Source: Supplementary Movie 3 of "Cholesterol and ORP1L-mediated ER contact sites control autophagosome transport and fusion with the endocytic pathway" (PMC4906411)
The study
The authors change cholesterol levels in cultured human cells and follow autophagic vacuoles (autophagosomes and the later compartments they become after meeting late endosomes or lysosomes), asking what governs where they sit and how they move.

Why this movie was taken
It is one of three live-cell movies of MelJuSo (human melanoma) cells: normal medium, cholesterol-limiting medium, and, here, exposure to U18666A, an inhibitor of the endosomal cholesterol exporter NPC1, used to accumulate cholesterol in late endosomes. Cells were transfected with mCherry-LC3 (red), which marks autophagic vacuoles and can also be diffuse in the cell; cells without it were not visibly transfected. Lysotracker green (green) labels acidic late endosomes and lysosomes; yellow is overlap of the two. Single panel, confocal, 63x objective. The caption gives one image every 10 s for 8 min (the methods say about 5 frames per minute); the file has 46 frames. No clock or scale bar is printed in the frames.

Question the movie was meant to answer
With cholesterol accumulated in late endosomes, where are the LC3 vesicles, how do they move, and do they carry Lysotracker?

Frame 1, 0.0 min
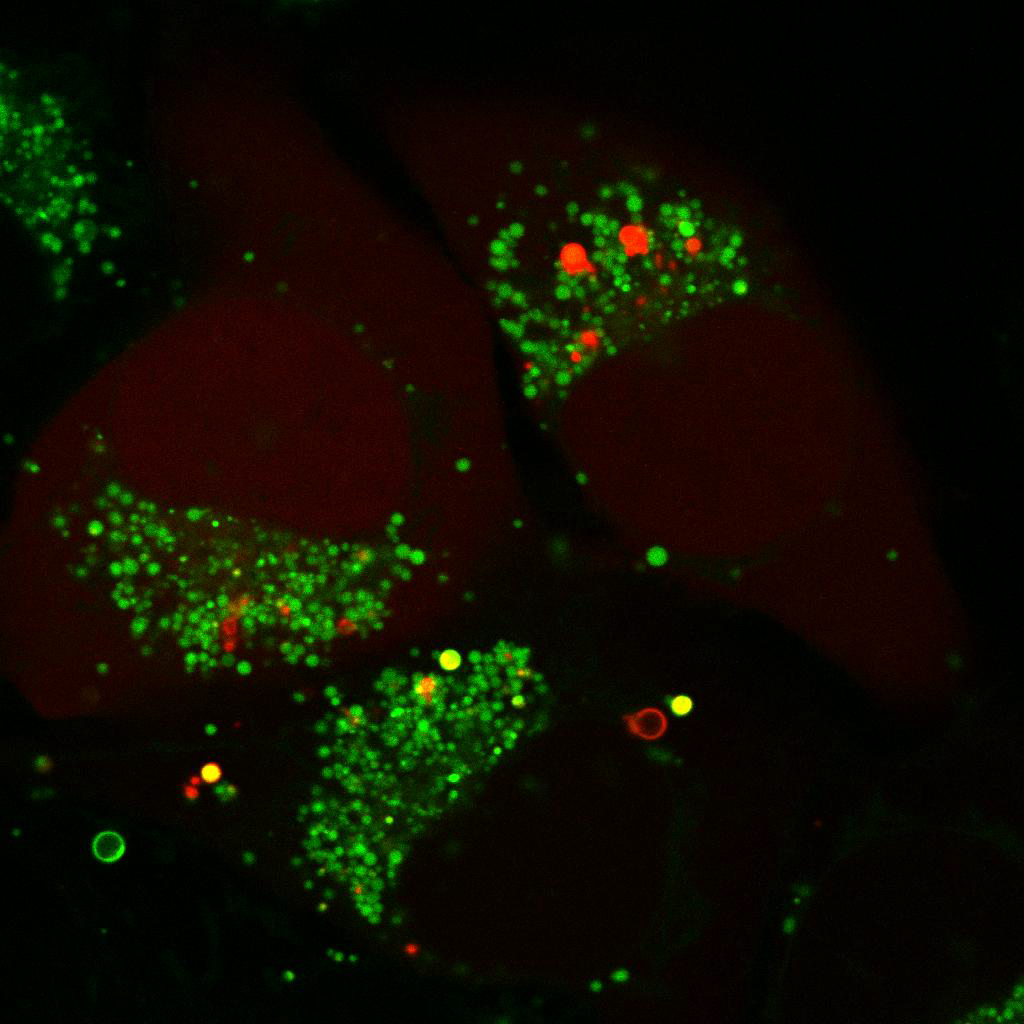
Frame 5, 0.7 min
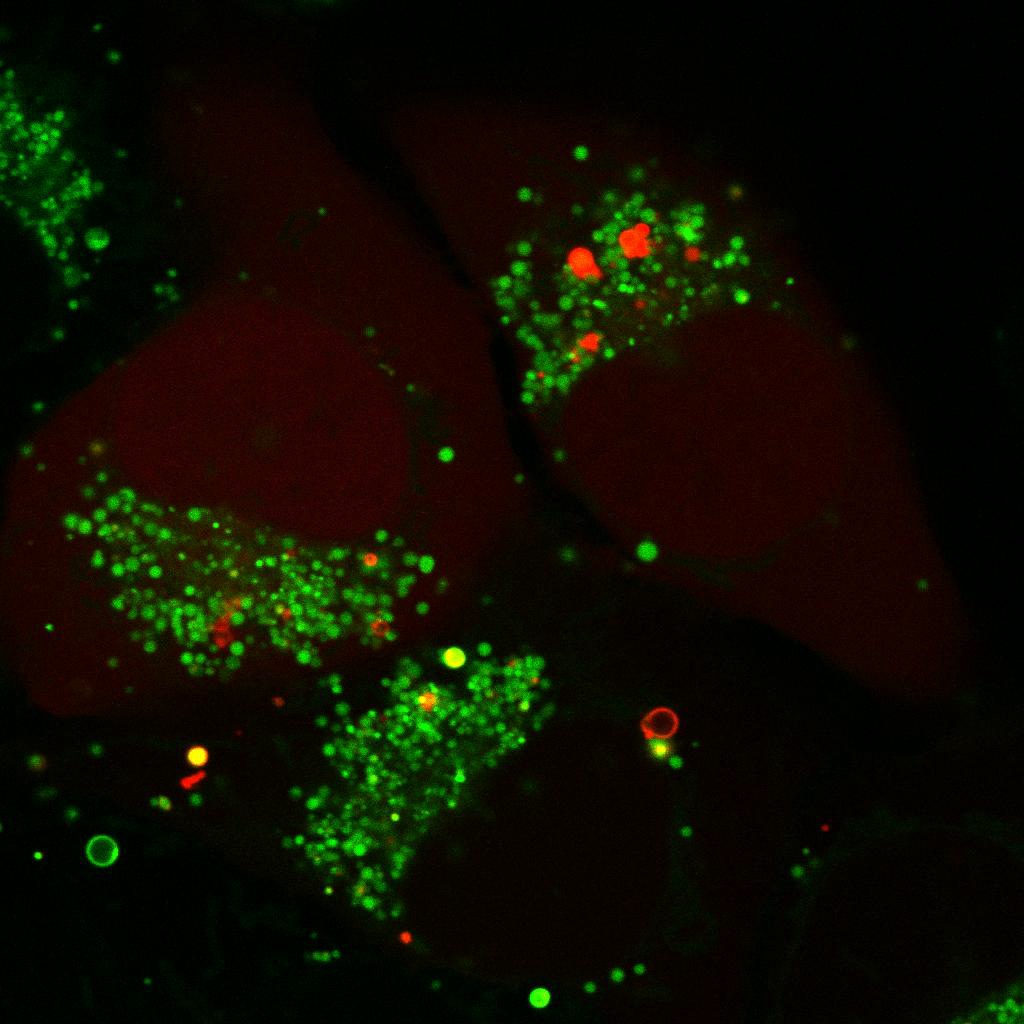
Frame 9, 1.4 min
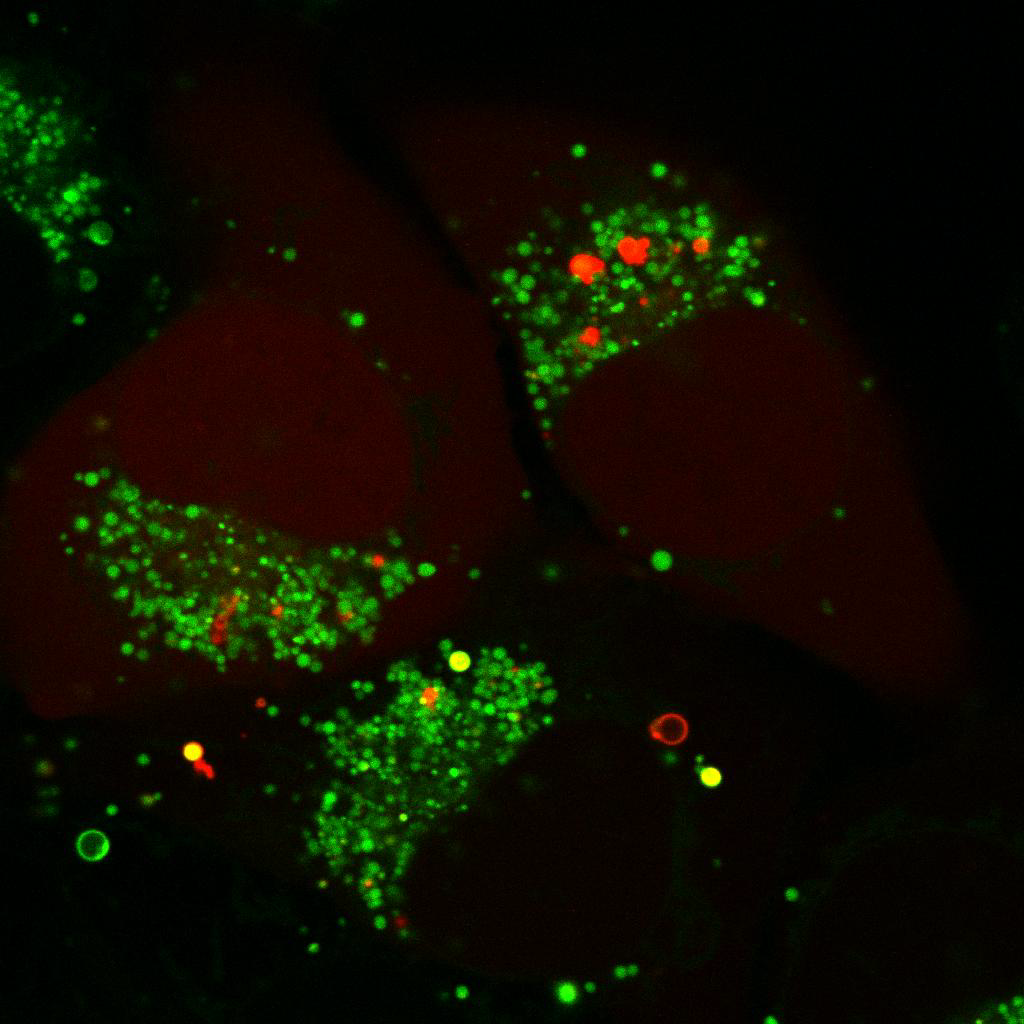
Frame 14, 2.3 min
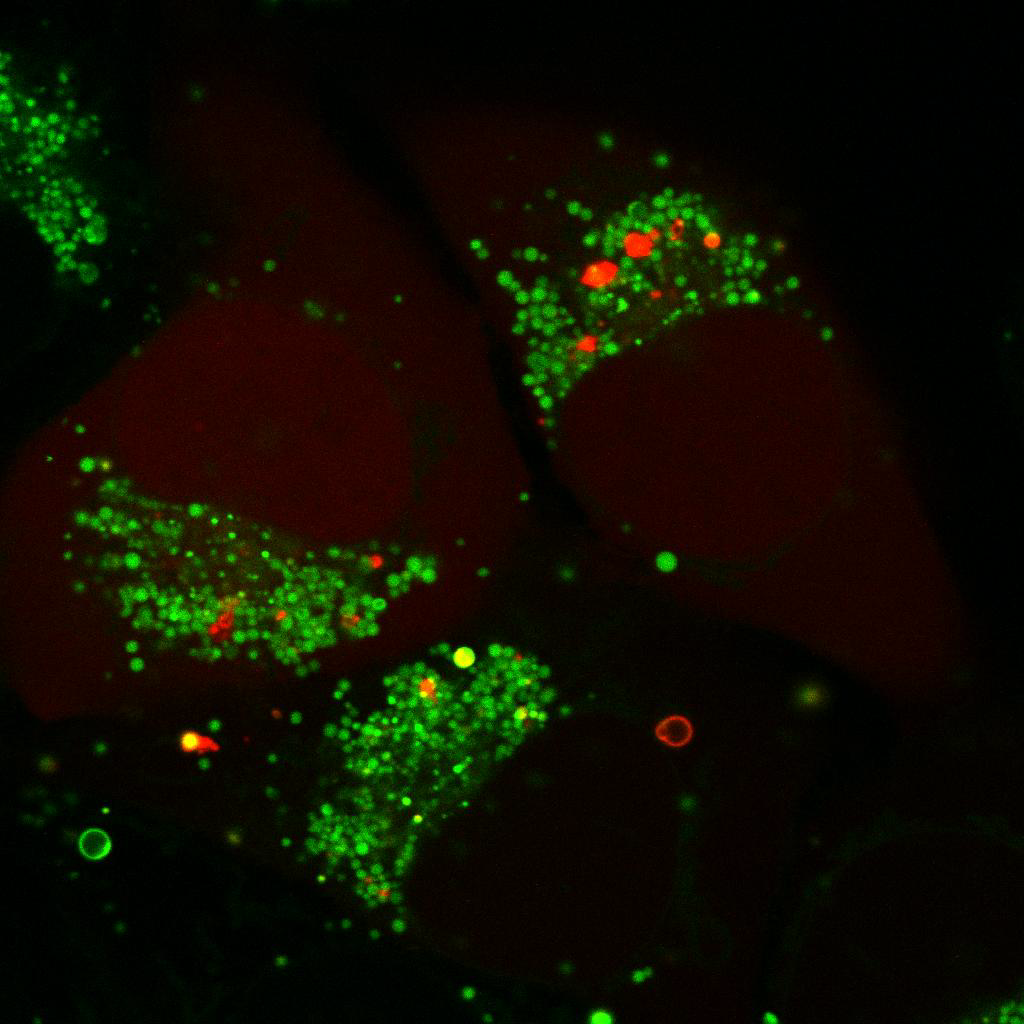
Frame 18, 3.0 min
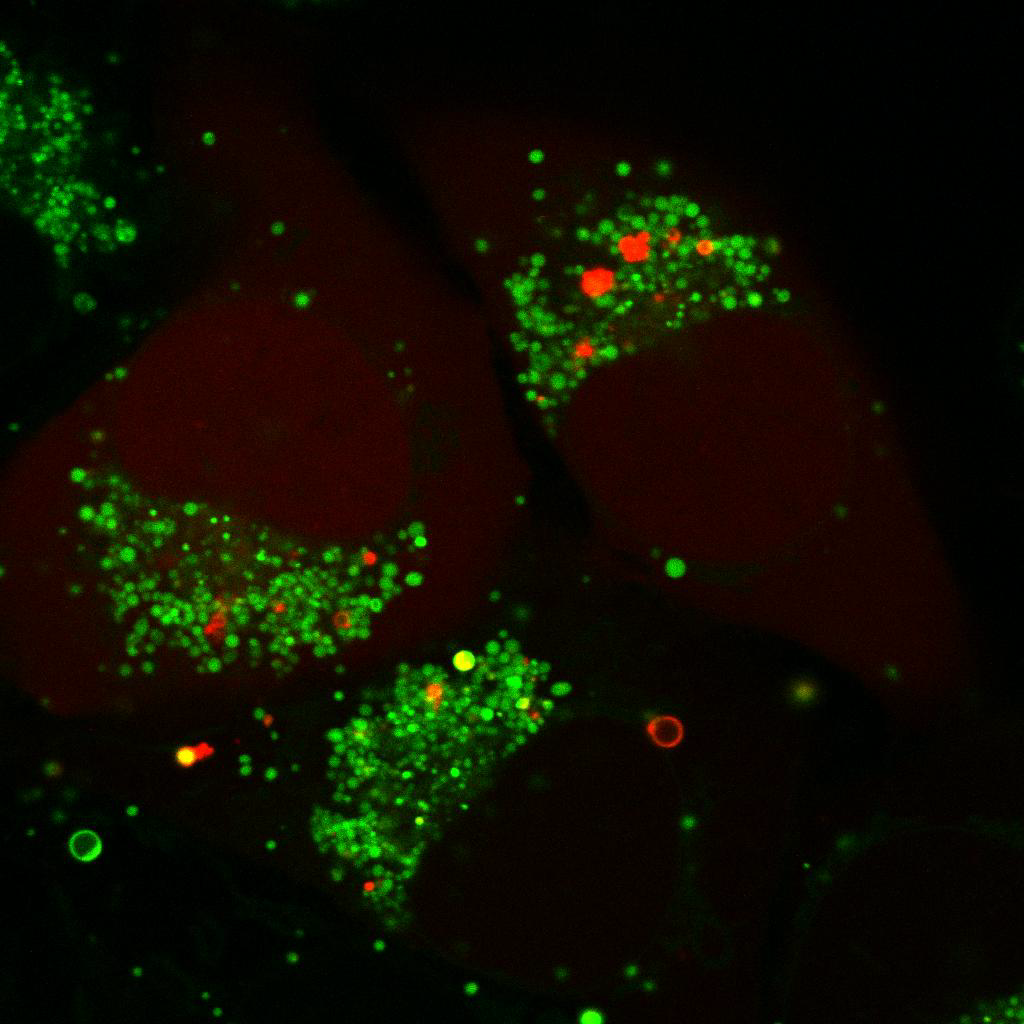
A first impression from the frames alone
A large vacuole keeps Lysotracker on its rim and not in its lumen for the whole recording. Seen: a vacuole about as wide as the LC3 ring carries a Lysotracker rim around a dark lumen from 0.0 to 8.0 min. It has no visible LC3. The rim is fairly even at first and later looks crescent-like, brighter on one side. A small acidic vesicle sits against it near 5.2-5.3 min with no visible filling. A smaller vesicle in the left cell's cap is also hollow. Established: Lysotracker is a weak base that normally fills an acidic lumen. Inference: the dye may be held in membrane or in a layer of small intraluminal vesicles or lipid pressed against the limiting membrane, leaving a core that is non-acidic or excludes dye. Alternatives are a thin acidic cytoplasmic shell of crowded vesicles, or an endosome swollen by drug or dye. The earlier notes did not describe it. It is a useful counterpart to the LC3 ring: similar size, opposite marker.

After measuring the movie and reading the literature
One vacuole holds acid dye at its edge
In a film of cells treated to trap cholesterol, one swollen compartment about 2 micrometres wide keeps an acid-seeking dye in a thin shell and in a bright patch that shifts along the inside of its wall, while its centre stays only faintly stained for eight minutes; whether the treatment causes this is untested.

The missing tests come first. One plane and one acid dye cannot give pH, membrane or cholesterol content. The attempt to count such vacuoles by treatment failed, because the detector picked up gaps between vesicles. What follows concerns one vacuole in one movie; neither of two other movies clearly repeats it.

Seen: at lower left, a round vacuole about 1.8 µm across (scale from Fig. 1c, assuming equal zoom) has a green Lysotracker rim around a faint core in 46 of 46 frames. Core/rim is 0.28 ± 0.02. The LC3 ring in the same movie, of nearly identical radius, gives 0.20 ± 0.02 in red; a modelled filled ball gives about 0.99. The shell is real in this plane. The core is dye-poor rather than proven empty: its ratio exceeds the LC3 ring's and creeps from about 0.25 to 0.31.

Three parts of the first reading change. First, the rim is uneven from frame 1. A bright patch bulges inward, 7.7-9.1 px thick against 5.35 px opposite, and slides along the wall over about 98 degrees without circling. Second, the host is a neighbouring cell with little or no mCherry-LC3 (surrounding red 0.8-1.6, against 17.6 in the lowest transfected cell), so missing LC3 means little. Weak red on the rim is mostly codec leakage. Third, the second hollow vesicle is only a shallow dip.

Small vesicles touch or come close several times, not only near frames 29-32, with no core filling and no lasting gain of signal.

Inferred, about 45%: a swollen endolysosome with dye held by peripheral membrane or lipid, the patch being a mobile deposit inside it. A dye-excluding cargo with acidic fluid squeezed aside, or a dilute lumen with dye on the membrane, would look much alike.

A link to cholesterol is untested. Against it, the normal-medium movie has a same-size vacuole with moving bright strands and crescents, although its core is fuller (0.56-1.12).

The source paper uses Lysotracker to class LC3 vesicles and does not mention this in Fig. 1, Supplementary Fig. 1 or the passages searched. The nearest opened paper, PMC10803372, describes large weakly stained endolysosomes surrounded by bright acidic ones after PIKfyve inhibition; PMC1952175 reports that U18666A enlarges late endosomes. What remains new is the rim plus sliding inner patch in a single vacuole: a modest new case of a known kind.

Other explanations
1. Dye-excluding cargo (engulfed solid or lipid) with acidic fluid squeezed into a thin shell and a lens on one side. For: inward patch with a chord-like edge that slides. Against: round for 8 min, though a round body would also fit; no transmitted light. About 20%.
2. Dilute or weakly acidic lumen with dye bound to the limiting membrane, the patch being a membrane domain or a flattened attached vesicle. For: core/rim above the LC3 ring (0.28 vs 0.20); weak staining of large swollen endolysosomes is published (PMC10803372). Against: the patch bulges inward and is 1.4-1.7 times as thick as the opposite rim. About 20%.
3. Crowded small acidic vesicles around an unrelated object. Against: smooth continuous rim 5.35 px wide (LC3 ring 6.6 px), no separate dots; contacting vesicles stay resolvable. About 5%.
4. Imaging artefact (focus, display clipping, codec). Against: smaller Lysotracker bodies in the same frames look filled by eye, and the rim away from the patch is below saturation. A filled cap above or below the plane is not excluded without z data. About 5%.
Other or unidentified: about 5%.

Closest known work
Nearest: PMC10803372 (opened by passages). PIKfyve inhibition gives bright small LysoTracker vesicles gathered around much larger, weakly stained vacuoles; the authors suggest dye dilution. Same: large swollen late endosome/lysosome with weak staining. Differs: drug, and no continuous LysoTracker rim with a sliding inner patch in the passages read. What is left as new: that rim-plus-patch form and its 8-min persistence, in 1 vacuole.
PMC8577523 (opened by passages): Vacquinol-1 gives enlarged lysosomal vacuoles distinct from small LysoTracker-bright organelles, some inside swollen lysosomes. Same: bright material inside a large vacuole. Differs: drug; discrete bodies.
PMC1952175 (opened by passages): U18666A gives 2-3 fold larger late-endosomal compartment and altered intraluminal vesicle dynamics. Same drug; no Lysotracker rim in passages read.
PMC3279510 (opened by passages): LysoTracker Green in Leishmania vacuoles, rich or feeble by type. Differs: infection; no rim and patch in passages read.
PMC11599563 (search abstract only): LAMP1-positive vacuoles that exclude LysoTracker. No acidic rim in the abstract.

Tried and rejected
- Ring counting across three movies: first version returned nothing; the second fired on gaps between vesicles and stopped part-way through the statin movie. No prevalence is claimed and no hand count was made.
- LC3 on the rim: red/green 0.11-0.15 against a median 0.06 in other green objects looked like weak LC3. But blue, which carries no dye, is nearly as high on the rim (14.2 vs 16.7), and red equals blue elsewhere. Mostly codec leakage. At the patch red stays above blue (35 vs 12) beside saturated green; unresolved.
- Dye delivery by docking vesicles: green rises about 7% in frames 18-26, then falls back; a nearby cap also drifts up by about 15% over the movie. Not supported.
- Patch growth: thickness 7.7 to 9.1 px, but tilt or rotation through one confocal plane would do the same. Open.
- Steady core: ratio creeps from about 0.25 to 0.31; focus, bleaching or slight filling not separated.
- Duplicate frames: none.

